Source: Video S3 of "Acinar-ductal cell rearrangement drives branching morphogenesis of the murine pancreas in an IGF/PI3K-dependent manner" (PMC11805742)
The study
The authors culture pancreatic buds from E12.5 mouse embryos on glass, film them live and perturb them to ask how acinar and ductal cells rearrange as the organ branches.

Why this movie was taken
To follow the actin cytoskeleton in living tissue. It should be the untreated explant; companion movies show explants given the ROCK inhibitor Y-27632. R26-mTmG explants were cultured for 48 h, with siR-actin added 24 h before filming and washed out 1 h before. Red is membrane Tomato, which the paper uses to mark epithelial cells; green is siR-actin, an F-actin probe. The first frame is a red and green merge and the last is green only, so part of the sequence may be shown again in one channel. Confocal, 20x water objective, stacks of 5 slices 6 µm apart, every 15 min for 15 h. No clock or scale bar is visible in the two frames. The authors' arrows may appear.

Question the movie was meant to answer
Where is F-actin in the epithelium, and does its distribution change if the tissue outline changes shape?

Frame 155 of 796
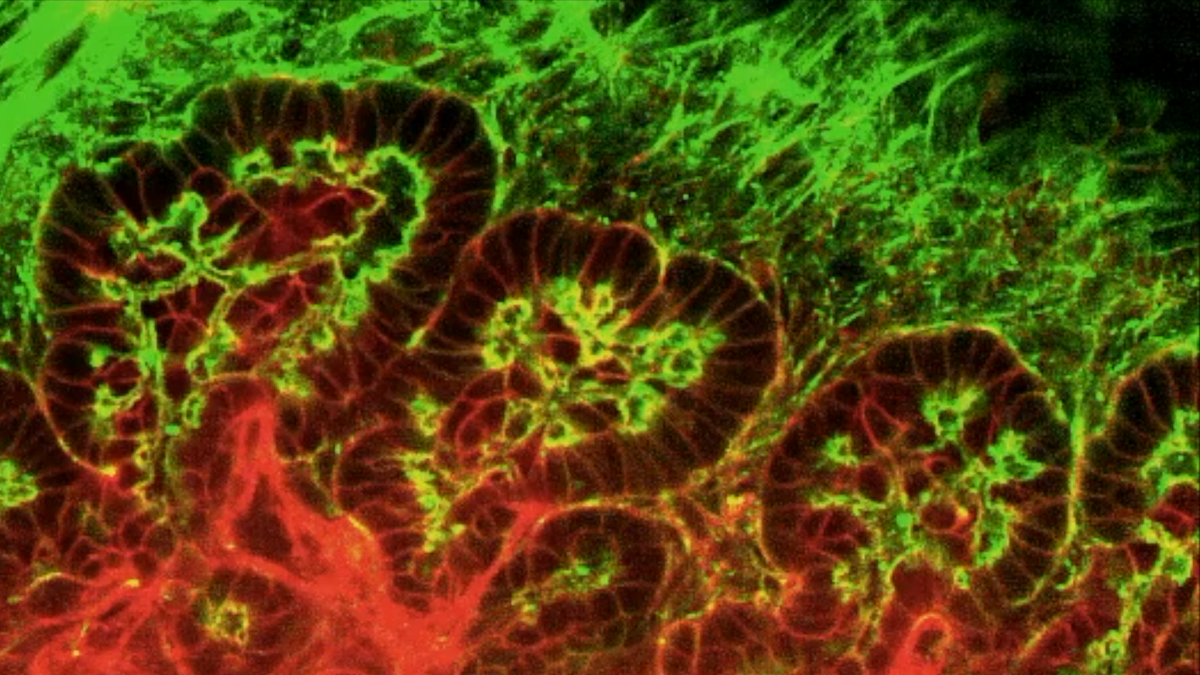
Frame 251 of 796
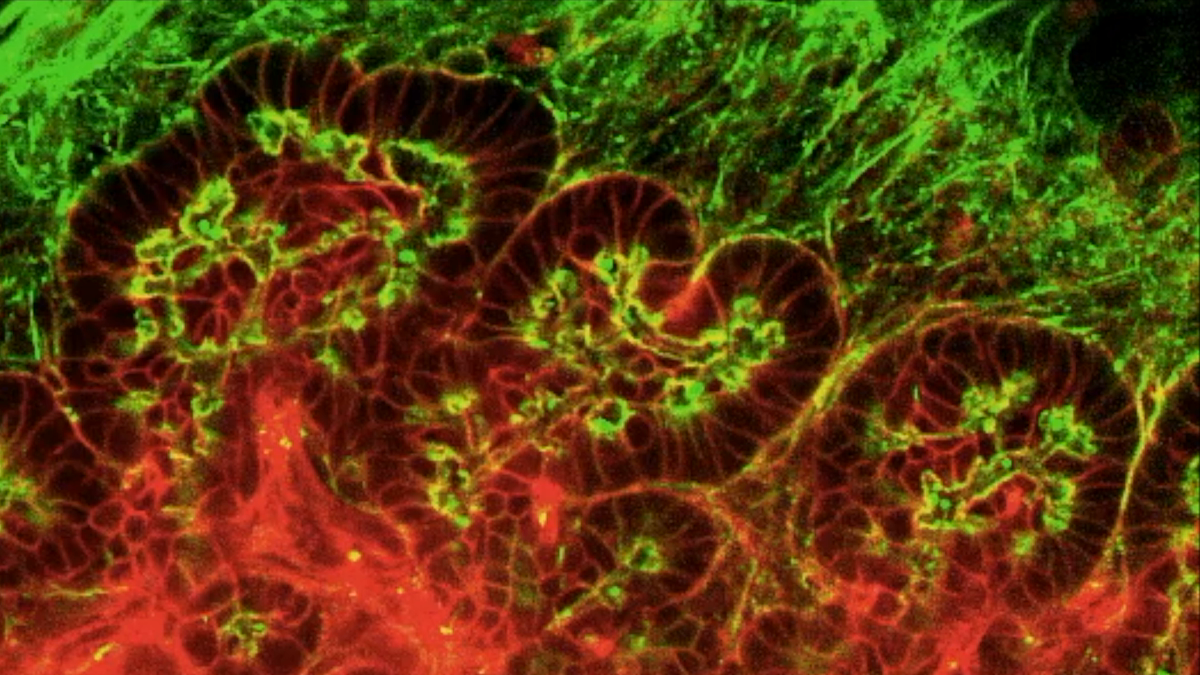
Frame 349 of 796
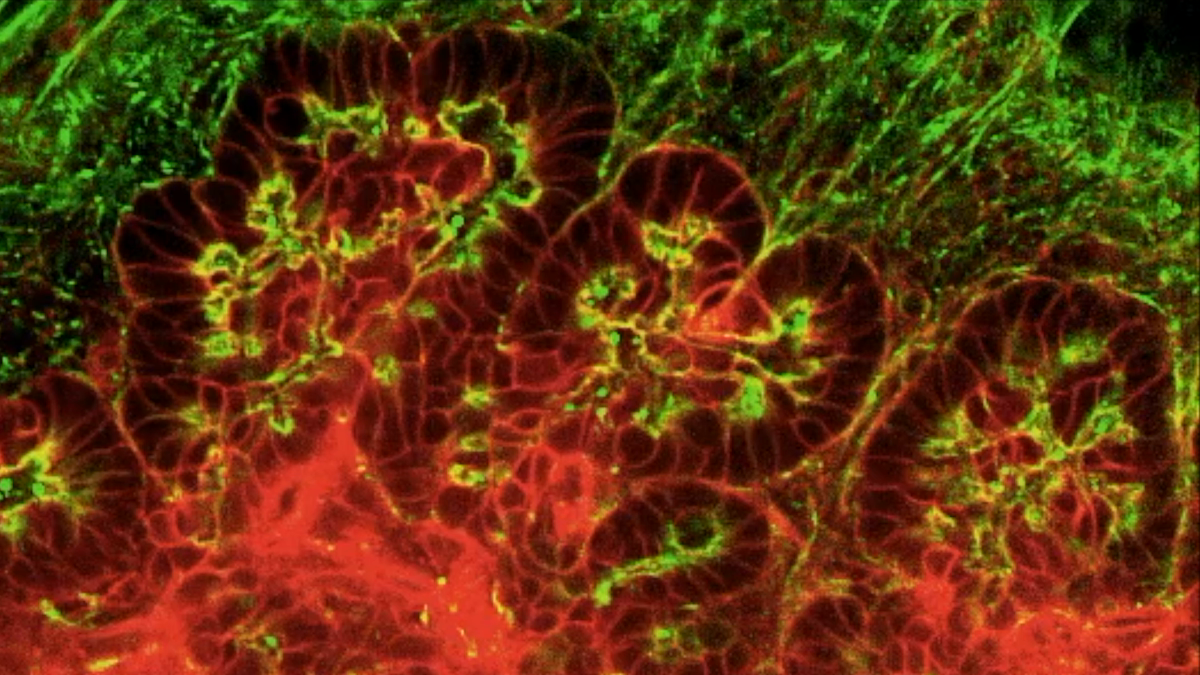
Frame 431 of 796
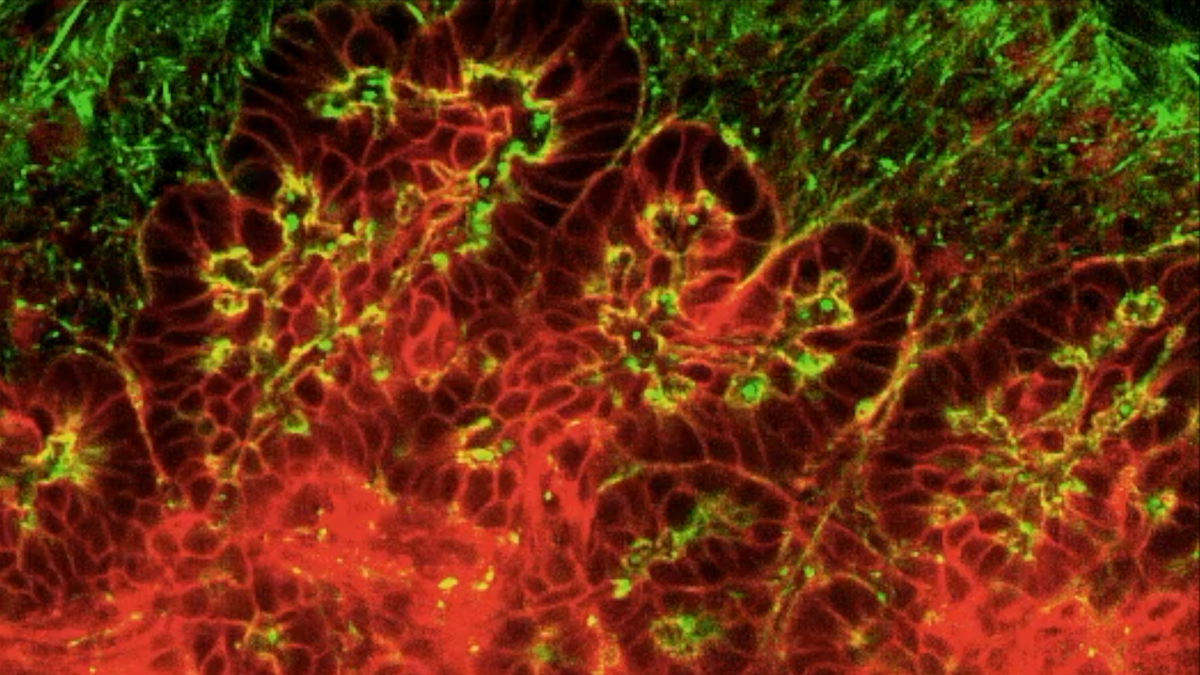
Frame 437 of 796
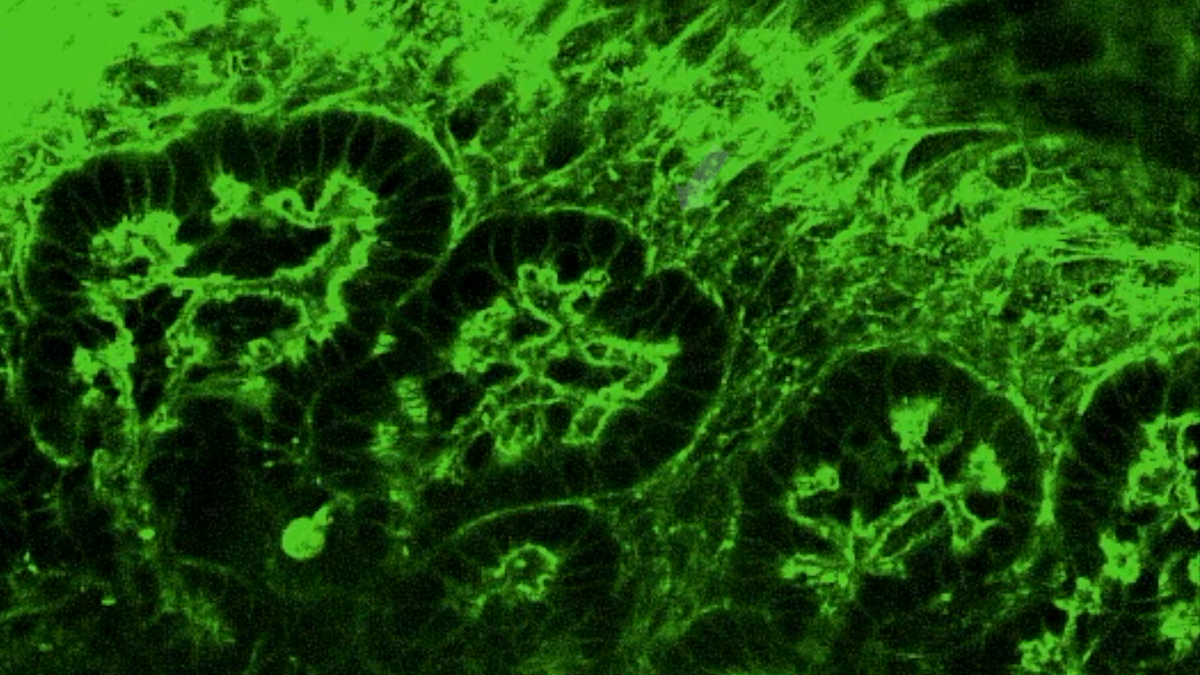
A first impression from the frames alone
A single isolated F-actin rod persists inside the epithelium for hours. Seen: a short, straight, bright siR-actin bar lies apart from the apical network. It keeps about the same length, orientation and place within the lobe in every sampled panel from 248 to 415 (about 5.5 to 6 h, taking 15 min per time point). It lies beside or across a Tomato-rich cell body and is not described in the notes. Known: lateral borders here carry little F-actin, and new lumens in other epithelia begin as small actin-rich apical patches between cells. Inference: it could be an early apical patch that fails to open, an edge-on slit lumen, a stable contracted junction, an actin rod in a stressed cell, or a probe-stabilised filament aggregate. The unchanged shape is odd beside apical tracts that remodel throughout.

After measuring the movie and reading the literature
Lasting actin bar probably began at lobe edge
One short actin bar inside one growing mouse pancreas lobe lasts almost six hours; traced back, it seems to come from a strand of actin that briefly ran in from the lobe's outer edge, so it is more likely a leftover or out-of-plane edge of a small cleft than a new internal cavity, but this is a single case without depth data.

What cannot be tested comes first: only one optical view is shown, with no basement-membrane or ductal marker and no other actin reporter. The cause is therefore open, and everything below concerns one bar in one lobe.

The first reader's bar is real. It is found in 24 of 24 consecutive time points (merge 245-417, the same in green 621-793), about 5.75 h, at 8-23 robust SD over background and without fading. It is gone in the last two. It is less constant than described: length 14-27 px, tilt over about 30 degrees. It lies in line with Tomato-labelled cell borders, so it is best seen as an actin-rich stretch of an interface between interior cells.

Where does it come from? Played backwards, it leads to the lobe's outer edge. A spot sits just inside the rim (green 577), a beaded strand joins it to the rim (585), then a faint line (593), then a separate deeper streak (599-615), then the bar. A rim trace finds an inward excursion of 33 px exactly there at 585 and 15 px at 593, and none there at the other 15 of 17 time points. Before the bar, actin on the path to the rim is stronger than to the apical network in 4 of 4 time points, and stronger than at least 95% of control points in 3 of 4. The authors' cleft in lobe 2 begins with a similar strand.

Some results weaken this. At 599 the path is ordinary; at 621 it slightly favours the apical side; at 667 and 697 it again favours the rim, so I cannot say that the basal link is lost. My first link test did not separate the two sides. Identity across 607-623 rests on position.

I put a basal, cleft-type origin at about 65%: an enclosed remnant, or the out-of-plane edge of a seam still attached. Fig 1B's narrow clefts ending at a ductal cell make the second easy to imagine. An early lumen is unlikely: no opening or joining in 5.75 h. siR-actin, 100 nM for 24 h, may lengthen its life.

Neither of two ROCK-inhibitor movies has such a bar lasting hours; one has short-lived bars on borders. The paper reports actin at clefts and attempts that fail, but nothing I read or saw mentions this bar; Figs S1-S5 were not viewed. This is a small addition to a known process, to be settled with the original z-stacks.

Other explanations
Junction bundle formed on a lateral border without a basal source (about 15%): for, in line with Tomato borders, weak rim link at 599 and 621. Against, strand at 585 and the rim-directed path at 593, 607 and 615. Early apical patch or slit lumen (about 10%): for, interior, 15-30 px from apical actin in most frames, apical path slightly stronger at 621, 629, 651, 681. Against, apparent start near the rim; never seen to open or join in 5.75 h. Cofilin-actin or nuclear rod (about 3%): on borders, not in cytoplasm; cofilin not stained. siR-actin aggregate as sole cause (about 5%): probe is jasplakinolide-based, 100 nM for 24 h, such probes can alter turnover (abstract); it may prolong life in any of these readings; not testable here. Furrow or midbody (about 1%): too long-lived. Image artefact (about 1%): 24 distinct time points, both renderings.

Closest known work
Nearest, opened: PMC11805742 (the source): same - basal actin at clefts, protrusions that retract, attempts that make no cleft. Left as new - one interior actin bar, 24 time points long, that probably started at such a site. PMC7801450 (opened, passages): F-actin/ZO-1 asymmetries on single membrane domains inside salivary buds. Same - interior actin-rich borders in a branching gland. Differs - duct precursors; no basal origin or tracking in the passages read. Abstracts only, not opened: PMC8635511, PMC3877059, PMC8119500 (cofilin-actin rods in Dictyostelium or neuronal cells); PMC12684325 (actin probes alter dynamics); PMC8303455 (siR-actin in chick embryos, 50 nM without malformation). Searches for remnants of regressed clefts found no match; the search covers titles and abstracts only.

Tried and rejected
A check used wrongly scaled coordinates; replaced by a check. Tomato under the bar by subtraction gave a dark hole (ratio 0.78), treated as a chroma artefact. Weakest-link test: seeds at 555, 569 and 585 fell on the rim; masks leak after about 741; rim and apical values are equal at most time points, so my earlier use of it as evidence for a lost basal link is withdrawn. Path test: no rim value at 577 or 585 (too close), and it stays high at 667 and 697. Rim trace: at most other time points its maximum lies at the window edge, so it is not a depth curve of the notch. The detector finds the bar as its longest track (21 detections within 23 time points; positive control); the next tracks are in stroma and seams. mmc6 pairing is approximate (correlation 0.67). Pixel size is estimated by eye.

